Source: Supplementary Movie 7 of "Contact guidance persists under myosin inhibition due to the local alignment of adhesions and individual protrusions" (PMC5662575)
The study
The authors film cultured cells on flat fibre scaffolds and inside 3D collagen matrices, with and without drugs that block non-muscle myosin II, to test how cells sense and respond to the fibres around them.

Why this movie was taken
It is the myosin-inhibited case in 3D collagen; a companion movie shows an untreated cell. An HT-1080 human fibrosarcoma cell is embedded in a 1.2 mg/ml rat-tail collagen I matrix with 50 µM blebbistatin, which inhibits the myosin II ATPase. Magenta is DiI, a membrane dye; green is confocal reflectance, which shows collagen fibres without a label. Overlap of the two looks white. Single panel; each frame is a maximum projection of a z-stack, so things at different depths can appear to touch. Imaging began within about 15 min of seeding, with stacks every 3 min; there are 11 frames. No clock or scale bar is visible in the frames checked.

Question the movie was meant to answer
With myosin II inhibited, how do the cell's protrusions and the surrounding collagen fibres behave over time, and how do they relate to each other?

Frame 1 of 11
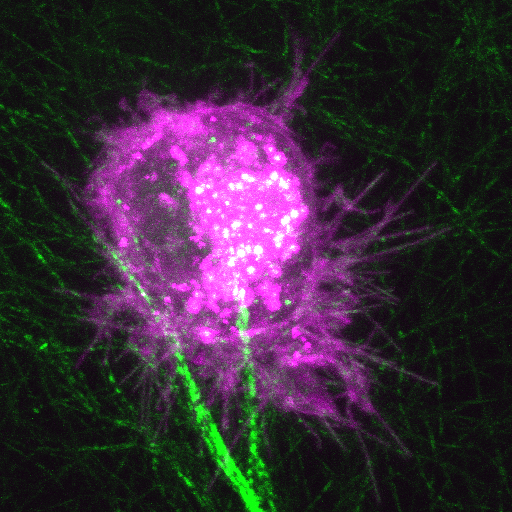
An HT-1080 fibrosarcoma cell is beginning to probe the collagen around it while its main contractile motor is inhibited. Normally, actin polymerisation pushes out thin protrusions, adhesions couple them to fibres through integrins, and myosin II pulls on actin so that protrusions retract and draw collagen inward. Blebbistatin should weaken that pull while leaving polymerisation able to drive extension, so the movie tests what protrusions and fibres do without strong contraction.

The cell body is still rounded, as expected soon after seeding, yet it already carries many slender, filopodia-like protrusions, densest on the side facing the two thick collagen bundles and along the adjacent flank. Some merge at their bases into broader membrane sheets. DiI also fills a dense cluster of compartments, probably endocytosed membrane, beside a dim region that is probably the nucleus. The bright puncta there are more likely reflective vesicles than collagen.

Most surrounding fibres are fine and run in many directions, with no obvious radial gathering toward the cell. The two thick bundles reach or pass the cell body, though the projection cannot prove contact. Because they are present at the outset, this frame cannot show that the cell assembled them; later displacement would be the evidence for pulling.

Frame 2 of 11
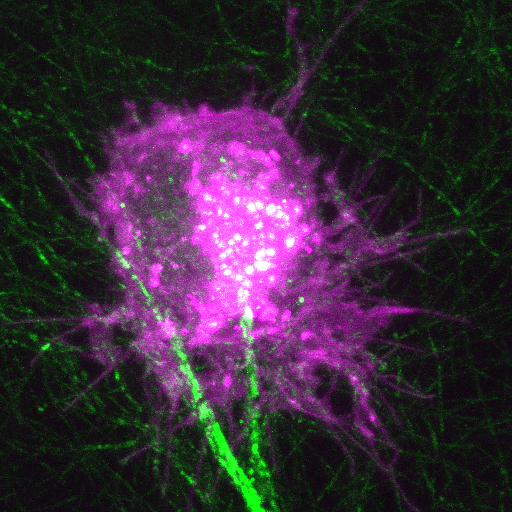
The cell is extending and reshaping its protrusions quickly, so membrane advance continues with myosin II inhibited, probably driven by actin polymerisation. Within one interval, the paired processes at the pole away from the thick bundles lengthen, new slender processes reach out on the flank beside the thicker bundle, and one beyond the opposite flank stretches farther into the matrix. Growth is not uniform: several straight spikes on that opposite flank are gone or replaced by bent, branched ones. Some turnover therefore persists, perhaps through actin disassembly or residual motor activity.

On the bundle-facing side, the membrane broadens into a web with open gaps, consistent with spreading between processes or merging of their bases. DiI signal also reaches farther along the thicker bundle, suggesting that the cell may be using it as a track, although depth overlap could mimic this. Inside the body, the DiI-rich compartments shift toward the bundles by roughly a tenth of a body diameter.

The collagen is not inert. Once the sideways drift of the whole field is removed, fibres around the cell move inward by about 0.5% of a body diameter, and their field shrinks by about 0.9% in area. That is too little to notice by eye, but it suggests that some pull remains, from residual motor activity or from membrane withdrawal.

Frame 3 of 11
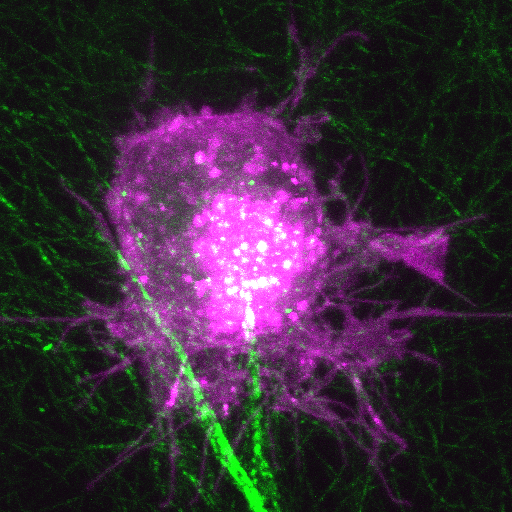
The cell is now turning some slender protrusions into sheet-like ones, so branched-actin growth probably remains active with myosin II inhibited. On the flank away from the thicker bundle, a thin triangular sheet now spans two diverging spikes at the end of a narrow stalk, a small lamellipodium-like fan far from the cell body. Just below it, a long process lengthens by at least a fifth of a body diameter, past the field edge, and a new spike rises from the pole opposite the bundles.

Other protrusions lose ground or change shape: a straight polar process is now hooked at its tip, and part of the bundle-facing web opens into separate strands. Such bending suggests low tension along those processes.

The cell edge beside the thicker bundle's inner end withdraws by about 5% of a body diameter, without visibly dragging the bundle. DiI shows no clear further advance along that bundle, so the track idea gains no support here. The internal compartments move again toward the bundle-facing side. Fine fibres keep creeping inward from all sides, shrinking their field by about 0.5% in area, slower than in the first interval and still invisible by eye.

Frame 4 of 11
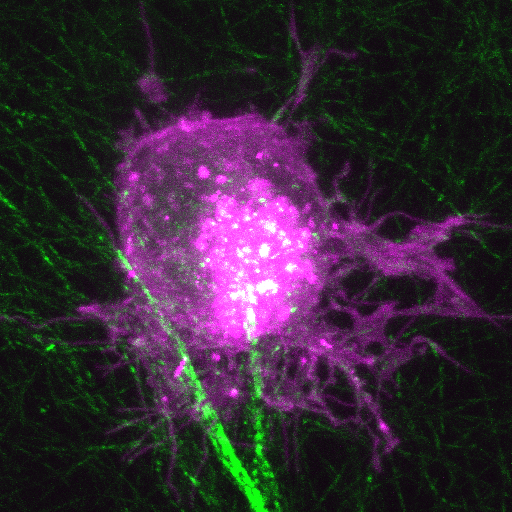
The cell is putting its growth into one flank, the side away from the thicker bundle, where the small fan has become a broad, branched arm. Its narrow stalk has widened, and its prongs have lengthened and forked, one now overlapping the long process below. Branched-actin growth probably keeps filling the spaces between spikes, while the neighbouring sheet opens into strands and holes, so sheets and spikes interconvert within minutes.

At the pole opposite the bundles, one spike lengthens and gains a swelling partway along, perhaps a local actin burst or a bolus of membrane. Long processes on the bundle-facing side shorten, and for the first time that side loses more membrane area than it gains, so withdrawal continues without full myosin II activity, probably through actin disassembly and membrane tension. The body edge on the flank beside the thicker bundle also keeps receding.

Fibres near the growing arm show no clear inward displacement. The collagen as a whole now creeps inward only slightly, about 0.3% in area, so this burst of branching is not accompanied by stronger pulling.

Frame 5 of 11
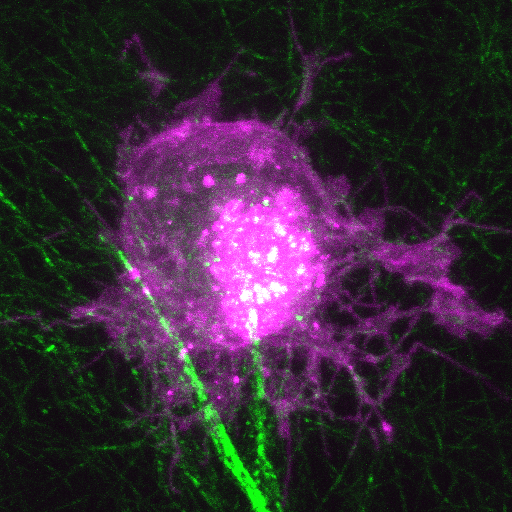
The cell keeps shifting its sheet-like membrane outward along the arm on the flank away from the thicker bundle. The lower prong, a narrow spike one interval ago, is now a broad ruffled lobe near its tip, while the upper prong has thinned to a forked strand. Branched-actin growth is probably moving from one prong to another rather than enlarging the whole arm.

At the pole opposite the bundles, a new triangular sheet rises and tapers into a spike, while the neighbouring swollen process shortens and hooks over. Its swelling becomes smaller and angular but persists. On the bundle-facing side and the adjoining flank, the web opens into a lattice of thin strands, and one strand reaches farther outward and straightens. Straightening hints at some tension, though renewed extension could also explain it.

The internal compartments shift slightly toward the arm, and the body edge beside the thicker bundle withdraws again, with a fine fibre still reaching it in projection. Nearby fibres creep inward by only about 0.3% in area, so protrusive work is still converted into very little matrix pulling.

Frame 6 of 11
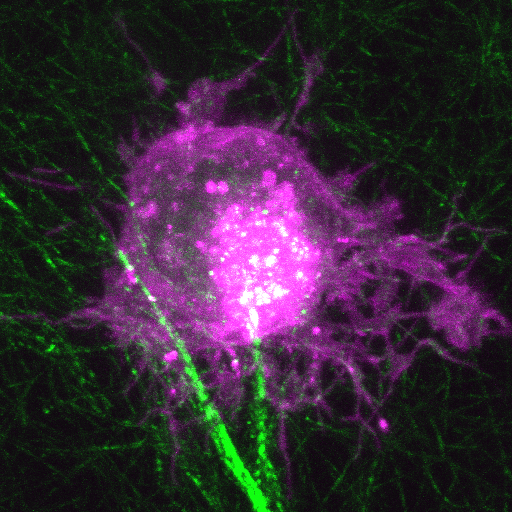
The cell keeps redistributing its protrusive activity between thin spikes and sheets, most clearly at the pole opposite the bundles. The triangular sheet there becomes a lumpy lobe while its spike lengthens greatly, its tip now overlapping that of the neighbouring forked process. They may share a fibre, but the projection cannot show contact. That neighbour loses its side prong, while the hooked process re-extends almost straight, so its bend was reversible rather than a step in collapse. Actin polymerisation probably drives the regrowth.

On the arm, the distal lobe rounds into a broader, ruffled pad, while the long process below shortens and bows, suggesting slack rather than a taut pull on collagen. Thin processes also appear beyond the flank beside the thicker bundle, so probing is not confined to the arm.

The inward creep of the collagen picks up slightly, to about 0.5% in area, with nearly all of the fibre field around the cell taking part. No fibre is visibly hauled in by the lengthened spike or the broadened pad, so the small pull looks spread over the whole cell rather than concentrated at growing tips.

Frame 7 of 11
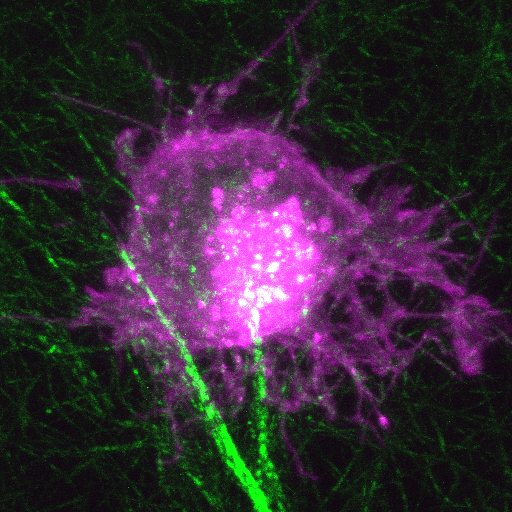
The cell is widening the base of its arm while still sending out new spikes, so it keeps advancing membrane with myosin II inhibited. Between the body and the arm, separate ruffles and strands give way to a broad, fan-like sheet fringed with spikes, probably through branched-actin growth. The distal pad moves outward and elongates, while the web behind it opens into larger gaps crossed by thin strands. One strand to the pad is straight, so some local tension may remain.

At the pole opposite the bundles, the lobe breaks down into short projections as its spike grows straight past the neighbour's tip, so their overlap did not stop its growth. A long new spike appears nearby, and the re-extended process hooks again. Two bundle-facing processes also bend at their tips, consistent with low tension or deflection by fibres.

Beside the thicker bundle, a fine fibre that meets the receding body edge begins to bow: its end at the cell moves inward by about 3% of a body diameter, while its outer part moves much less. That is the clearest sign so far that the cell is attached to a fibre and pulling it. Elsewhere the collagen creeps inward by about 0.5% in area.

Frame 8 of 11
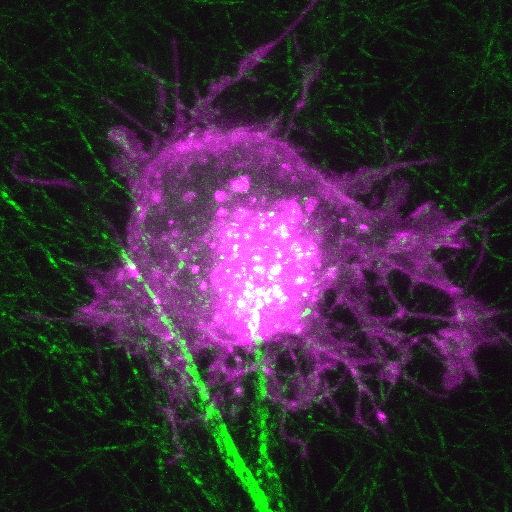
The cell is breaking sheet into strands near its body while adding membrane farther out, so the arm is remodelling rather than simply enlarging. Behind the distal pad, the web opens into larger, cleaner gaps bordered by strands that meet at nodes. The outer sheet develops dense ruffles and a longer spike, and the rounded pad becomes angular and pointed. Branched-actin growth probably continues at these outer edges as sheet is withdrawn between strands. The strands' straight edges suggest that membrane and cortical tension, or residual motor activity, still act locally.

At the pole opposite the bundles, a straight new spike rises while two neighbours shorten, and the longest process gains a swelling midway along its shaft. Beyond the flank beside the thicker bundle, one process withdraws from the field edge and bends sharply at its tip, which argues against a taut pull.

A fine collagen fibre visible in an enlarging gap stays in place as the membrane around it reorganises, so sheet can withdraw without dragging the fibre beside it. The fine fibre at the receding body edge, by contrast, is now clearly kinked toward the cell, and the surrounding collagen creeps inward by about 0.5% in area. Coupling to collagen is patchy, not absent.

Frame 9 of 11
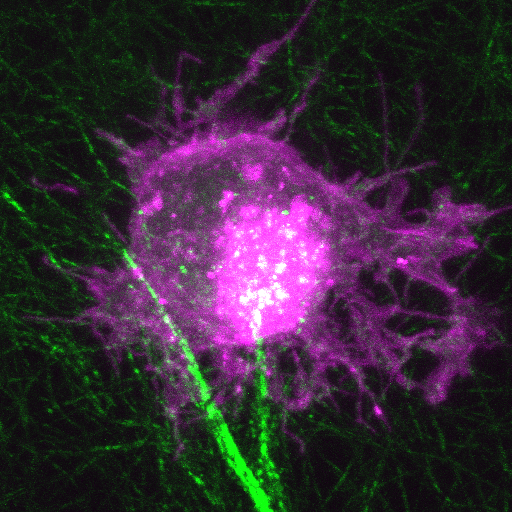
The cell is refilling part of its arm's web while pushing new membrane out at the edge, so the opening seen last interval was partly reversible: the gaps lose about a quarter of their area. Near the body, they narrow as sheet spreads across them. Farther out, the membrane widens along the outer spike, and the distal pad's point rounds into a lobe displaced toward the bundle-facing side. Branched-actin growth probably drives this local refilling.

Two thin spikes above the arm's base lengthen markedly, one of them curving. At the pole opposite the bundles, last interval's straight spike folds sharply at its tip, and the blunt lobe on the neighbouring flank tapers into spikes. Bending while others grow again suggests little sustained tension.

Beside the thicker bundle, a new process reaches a bright fine fibre in projection, yet that fibre barely moves, so overlap alone does not mean pulling. Nearby, the fibre at the body edge stays kinked toward the cell. The collagen as a whole draws in by about 0.7% in area, the most since the first interval, so a slow pull continues even while the arm is spreading.

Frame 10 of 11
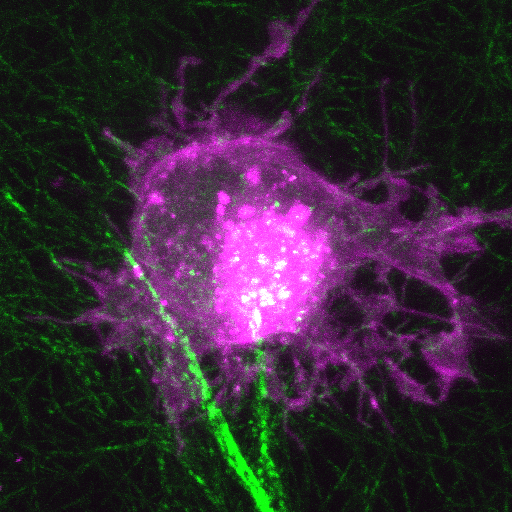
The cell is thinning its arm back into a tensed framework while feeding membrane into its outer prongs, and for the first time the arm's flank loses more membrane area than it gains. Near the body, sheet withdraws and some gaps reopen. At the far side, the rounded lobe becomes a sheet with concave edges drawn between pointed corners, a shape expected when membrane and cortical tension pull between held points, perhaps adhesions to fibres. Some local tension therefore probably survives blebbistatin. The outer spike thickens along its length, and new loops open at the arm's upper base.

At the pole opposite the bundles, the swelling on the longest process moves toward its tip by about an eighth of a body diameter and rounds up as the shaft behind it thins, which fits membrane and cytoplasm travelling outward better than growth in place. Its neighbour stays hooked.

The fibre in the arm's gap shows no clear movement, but the fine fibre at the receding body edge remains kinked inward, and the surrounding collagen creeps in by a further 0.5% or so in area. Whatever tension shapes the arm recruits collagen only weakly.

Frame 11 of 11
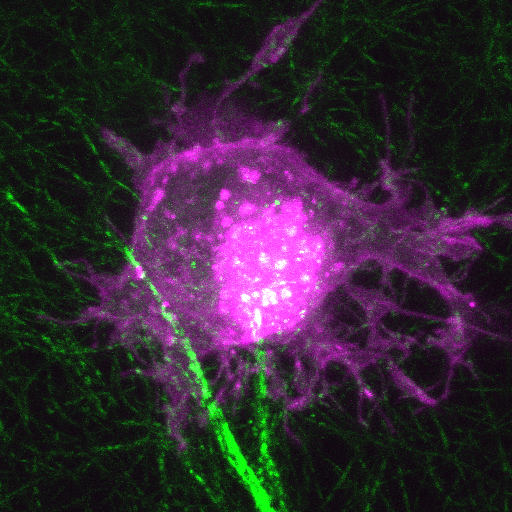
The cell is withdrawing sheet from the arm's far end and leaving strands behind. The concave-edged sheet thins to a narrow framework around a larger, rounded gap. One corner keeps its place at the end of a strand while the other dwindles to a thin process, which fits membrane retracting between held points, probably through actin disassembly and cortical tension. Nearby, the outer prong gains a side spike.

At the pole opposite the bundles, faint sheet spreads between process bases, and the swelling on the longest process stretches into a spindle without moving farther out, so its rounding was brief. The two thin spikes above the arm shorten slightly, as do processes beside the thicker bundle.

The fibre in the arm's gap stays put even as sheet collapses around it, yet collagen farther out creeps in by another 0.5% or so in area. Over about 30 minutes, fibres on all sides have moved toward the cell by about 3% of a body diameter, and one at the receding body edge has been bent inward. Myosin II inhibition therefore leaves protrusion vigorous and matrix pulling small but not abolished; this movie alone cannot say how much larger the pull would be without the drug.

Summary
Actin polymerisation normally pushes protrusions out, integrins couple them to fibres, and myosin II pulls. With blebbistatin weakening the pull, this HT-1080 cell kept protruding but rarely kept one shape. At 0 min its rounded body bore mostly slender spikes, and membrane on the bundle-facing side peaked at 6 min, then fell by over a quarter. Growth moved to one flank: a broad, branched arm by 9 min, ending in a ruffled pad by 15 min, with membrane area there doubling by 24 min. From 18 to 30 min its sheet opened into strands, partly refilled at 24 min, then thinned to a framework around large gaps. Branched-actin growth probably drove the sheets; actin disassembly, membrane tension and residual motor activity may explain withdrawal. At the opposite pole a spike appeared by 12 min and lengthened, while neighbours bent, shortened and regrew. The collagen was not still. With field drift removed, fibres on every side crept inward by about 3% of a body diameter, shrinking their field by about 5% in area, fastest in the first 3 min. One fine fibre at the receding body edge beside the thicker bundle was bent into a kink.

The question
Partly. With myosin II inhibited, protrusions remained numerous, branched, flexible and short-lived (frames 1, 4, 6 and 9), and matrix pulling was weak but present. Sheet in the arm opened, refilled and collapsed around a nearly stationary fibre (frames 8 to 11), so withdrawal there was poorly coupled. The kinked fibre (frames 7 to 11) is the best sign of attachment and pull, and it lies at the withdrawing body edge, not at a growing tip. In the untreated companion cell, over the same number of frames, the fibre field shrank more, about 8% in area, and protrusions were broader and fewer, as expected if myosin II adds force. In fibroblasts, extending and retracting protrusions pull collagen toward the body in the first hours after seeding (PMC2764386). Residual motor activity is possible, since light below 500 nm degrades blebbistatin and its usual doses precipitate (PMC4886532); the wavelength used here is not given. One cell per condition cannot settle the size of the effect, and general gel shrinkage or other cells may contribute to the inward creep. Whether protrusions follow fibres stays open: a forked polar process overlies converging fibres, but the projection cannot prove contact.

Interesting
First, the longest process at the pole opposite the bundles carries a swelling that moves tipward by about an eighth of a body diameter between frames 9 and 10, then becomes a spindle. This could be an actin wave or transported membrane and cytoplasm. Confidence in the movement is moderate, in its cause low. Imaging F-actin and a cytoplasmic dye faster would distinguish them.

Second, the arm's strands meet at nodes and its edges become straight or concave (frames 8 to 11), suggesting residual tension between held points. Confidence is moderate. Cutting strands by laser would test tension; labelled paxillin and single z-planes would test whether nodes are adhesions. Arp2/3 inhibition would test whether branched actin refills the web.

Third, the body's far pole recedes by nearly a tenth of a body diameter and the flank beside the thicker bundle by about a sixth, while the DiI-rich compartments shift mainly toward the bundles, mostly by frame 3, and less toward the arm. A fibre bends where that flank withdraws, so body retraction may pull collagen more than protrusions do. Confidence is moderate in the movements, low in the cause. Drift-corrected volumes with nuclear tracking, and release of the kinked fibre by adding an actin inhibitor, would test it.

